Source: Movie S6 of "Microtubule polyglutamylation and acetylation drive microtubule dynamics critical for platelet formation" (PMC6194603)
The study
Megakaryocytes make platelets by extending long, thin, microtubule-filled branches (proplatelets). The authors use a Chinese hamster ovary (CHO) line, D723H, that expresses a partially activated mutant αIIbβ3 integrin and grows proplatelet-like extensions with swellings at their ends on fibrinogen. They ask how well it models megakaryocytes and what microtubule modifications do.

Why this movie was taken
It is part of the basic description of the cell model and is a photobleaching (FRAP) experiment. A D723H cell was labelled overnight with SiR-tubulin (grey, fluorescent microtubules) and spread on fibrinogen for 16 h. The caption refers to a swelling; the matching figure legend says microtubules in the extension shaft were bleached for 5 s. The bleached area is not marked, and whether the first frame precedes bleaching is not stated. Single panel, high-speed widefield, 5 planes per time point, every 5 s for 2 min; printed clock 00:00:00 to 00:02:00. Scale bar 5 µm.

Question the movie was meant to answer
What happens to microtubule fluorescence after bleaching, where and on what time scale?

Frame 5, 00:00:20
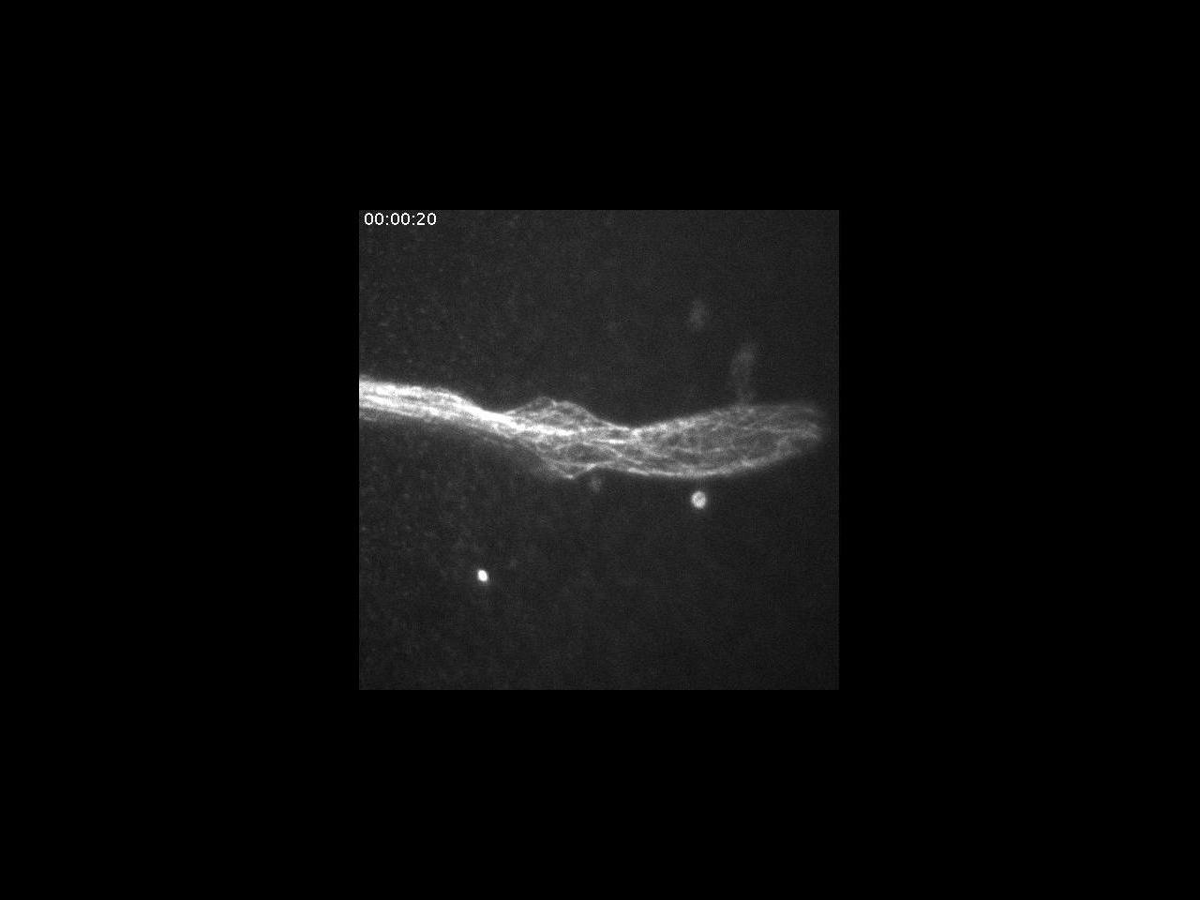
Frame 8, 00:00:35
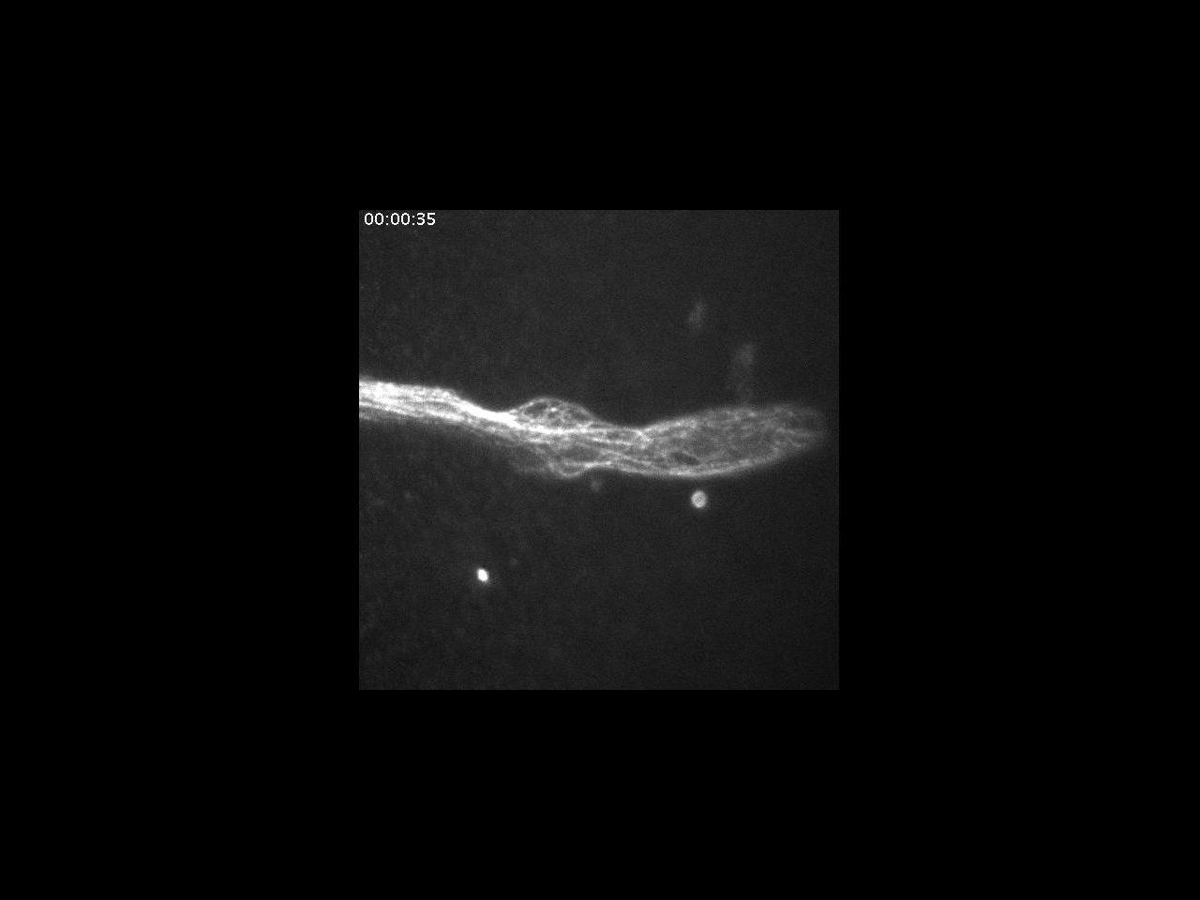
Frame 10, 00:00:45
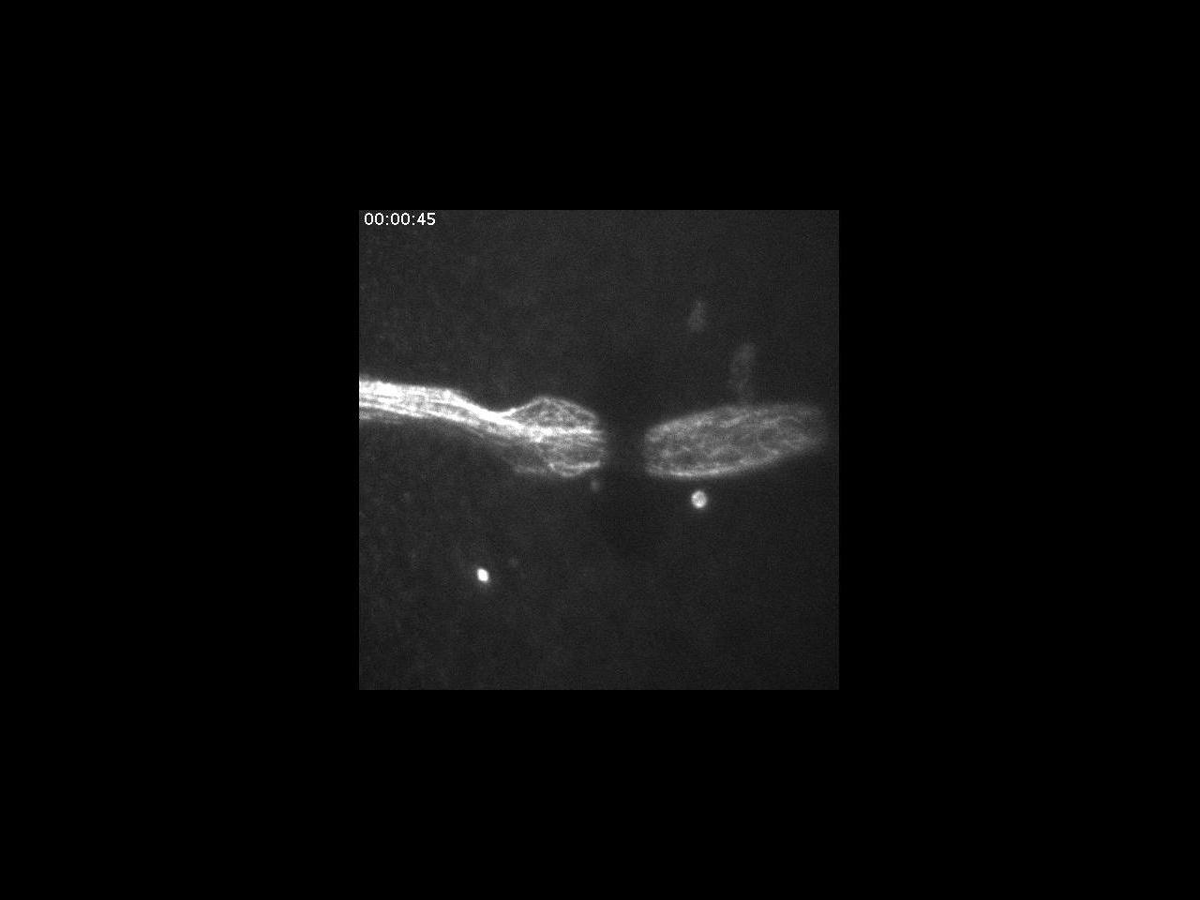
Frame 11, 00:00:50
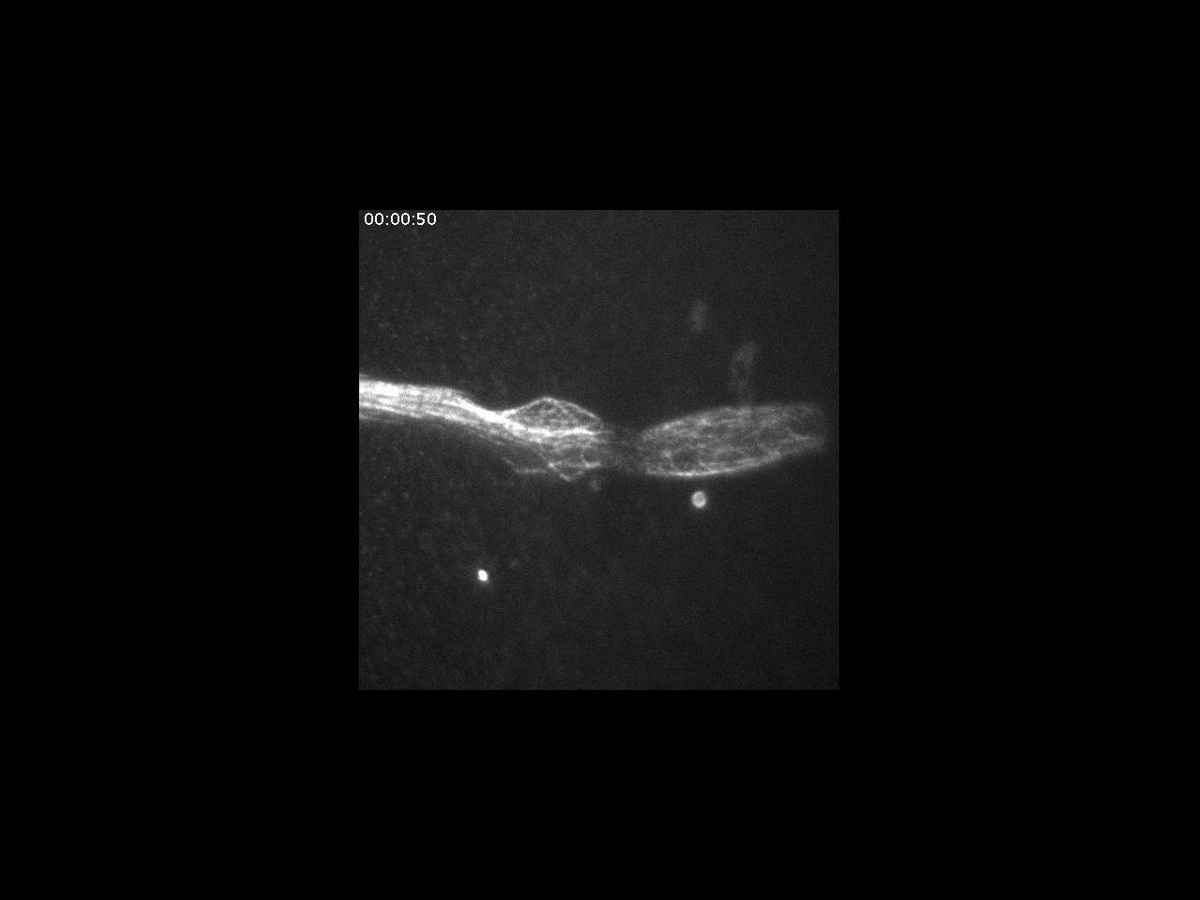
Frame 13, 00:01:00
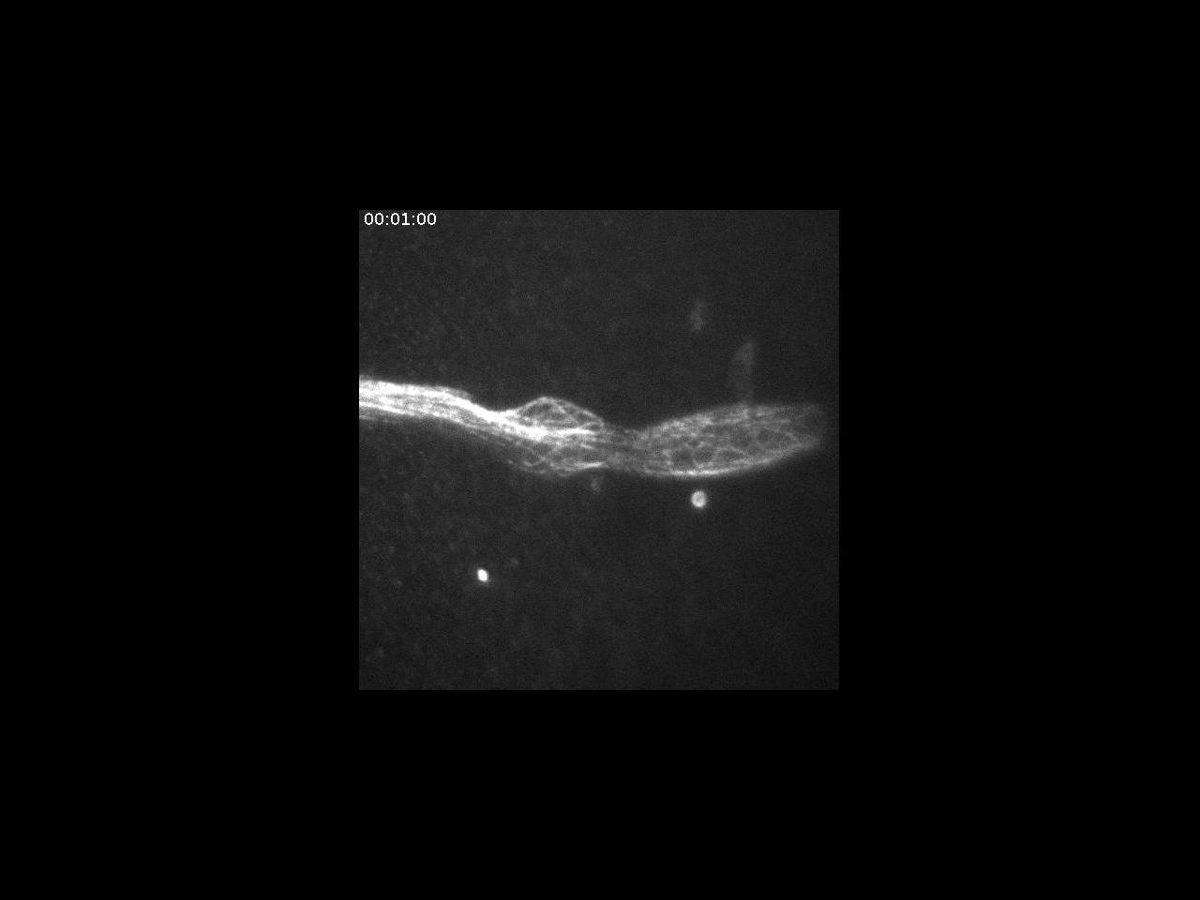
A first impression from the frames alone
Microtubules repeatedly form a sharp corner at nearly the same spot. Seen: a corner is present at about 20-30 s, relaxes, returns as a V at 50 s, relaxes, and forms again from about 95 s, ending as a bright hook at 2 min. Each time the vertex lies within roughly 1 µm of the same place, although the filaments feeding it change. Inference: recurrence points to a fixed local constraint, such as a cortical anchor, an integrin adhesion to fibrinogen or an organelle, at which moving microtubules catch and bend. A fixed outpocketing of the membrane could also shape them.

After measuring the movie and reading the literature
Microtubules bend repeatedly at one bulging edge
In one platelet-like cell extension, microtubules bent outward three times in two minutes in the same one-to-two-micron stretch of edge, most likely because the cell bulges there, although the movie has no membrane marker to prove it.

The test that would settle this finding, a membrane or adhesion marker imaged with the microtubules, does not exist for this movie. Everything below concerns one cell and three events in two minutes.

What is seen: the lower edge of the shaft-side bulge carries an outward bend of microtubules at 20-30 s, a V for one frame at 50 s, and a third bend from about 95 s that ends as a bright hook. Reference objects do not drift. The first bend precedes bleaching and the last begins about 50 s after it, so bleaching cannot explain all three.

The description must be softened. The last vertex is 0.7-1.4 µm shaftward of the others, most angles are open at about 125-150°, with sharper values in two weak late frames, and other kinks lie on the same edge. A stretch of edge recurs, not a point. A single fixed anchor point is therefore unlikely; a patch about a micron wide is not, and such patches are known beside adhesions in other cells.

The favoured reading is that the edge already bulges here and moving filaments are pushed against it. The outer limit of tubulin signal bulges 0.7-0.9 µm in all eight frames without a bright bend and by a similar amount in the four frames before the first. In five of those eight unbent frames faint signal extends beyond the blur of the outermost bright filament. In one of three episodes a filament bows outward by about 0.9 µm in 25 s and stops at a faint rim already visible.

Several measurements weaken this. Outline and filament are the same signal, move together without lag (Spearman 0.87), and in bent frames are separated by no more than blur; three of eight unbent frames also show only blur. The deepest point of the unbent outline lies about 1.5-2 µm from the early vertices. The outline moves outward as the hook forms, so the filaments may make the bulge. I lowered the reading to about 55%. What drives the filaments is untested.

Movie S4, one other cell, has side projections with a stable outline in 30 of 30 frames, lined by microtubules, but repeated bending was not measured there.

The paper uses this cell only to show fluorescence return and discusses coiling and buckling generally. The nearest paper opened describes dynein-dependent bends against transient pinning points. What remains new is three bends in one place in one cell: a modest case of a known behaviour.

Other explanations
Micron-sized cortical or adhesion patch that holds microtubules: about 20%. For: recurrence in one stretch of edge; cortical stabilising complexes form micrometre-sized patches beside focal adhesions. Against: no integrin, talin or linker channel; nothing shows capture. A single fixed anchor point is under 5%: vertices differ by 0.7-1.4 µm without drift.

Separate transient pinning or buckling events that fall together by chance: about 20%. For: only 3 events, one lasting one frame; other kinks on the same edge; bends against pinning points that release within a minute are known. Against: the outline bulges here in all phases.

Filaments themselves make the bulge (reverse of the favoured reading): not excluded, because contour and ridge move together; part of the remaining doubt.

Bleaching, light or focus artefact: under 5%. 1 of 3 bends (50 s) follows the bleach (first bleached frame 45 s) and could involve a focus change; the first precedes it and the last begins about 50 s later.

Organelle pushing outward: dark oval areas lie above the bend at 0-35 s and 85-120 s; untested.

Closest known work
Nearest: PMC4790857 (passages opened). In LLC-PK1 cells local microtubule bends form by dynein-dependent transport toward transient pinning points (typical lifetime under 1 min) and relax on release. Same: bends form and relax within tens of seconds. Different: single microtubules under the nucleus, far from the edge. Left as new: only that three bends fell in one stretch of edge of a proplatelet-like swelling, in one cell.
PMC11697242 (passages opened): microtubules align with the cell edge at the rim of patterned fibroblasts; no recurrence in time.
PMC4995097 (passages opened): talin-KANK1 brings micrometre-sized cortical microtubule-stabilising patches to focal adhesions; it concerns plus-end growth and plus ends perpendicular to the margin, not side bends in the passages read.
PMC6194603 (source): coiling and buckling in swellings.
PMC7589885 (passages opened): same D723H model; no bends found in the passages.
PMC4739764 (abstract only): cortical dynein and kinesin-1 in neurons.

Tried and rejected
Constant contour-to-filament offset as evidence of a separate edge: withdrawn; it equals blur at a reference edge. Lag between contour and filament to decide which leads: no asymmetry at 5 s sampling. Matching hinge and vertex positions: not independent. Path tracing in every frame: failed on spurs. Brightest-pixel centroid as vertex: picked the wrong bundle in unbent frames and the wrong filament in Movie S4. Lower contour threshold (+12): too noisy, chord depth mostly shallow or negative. Drift: excluded. Movies S5 and S7: wrong label, too small.

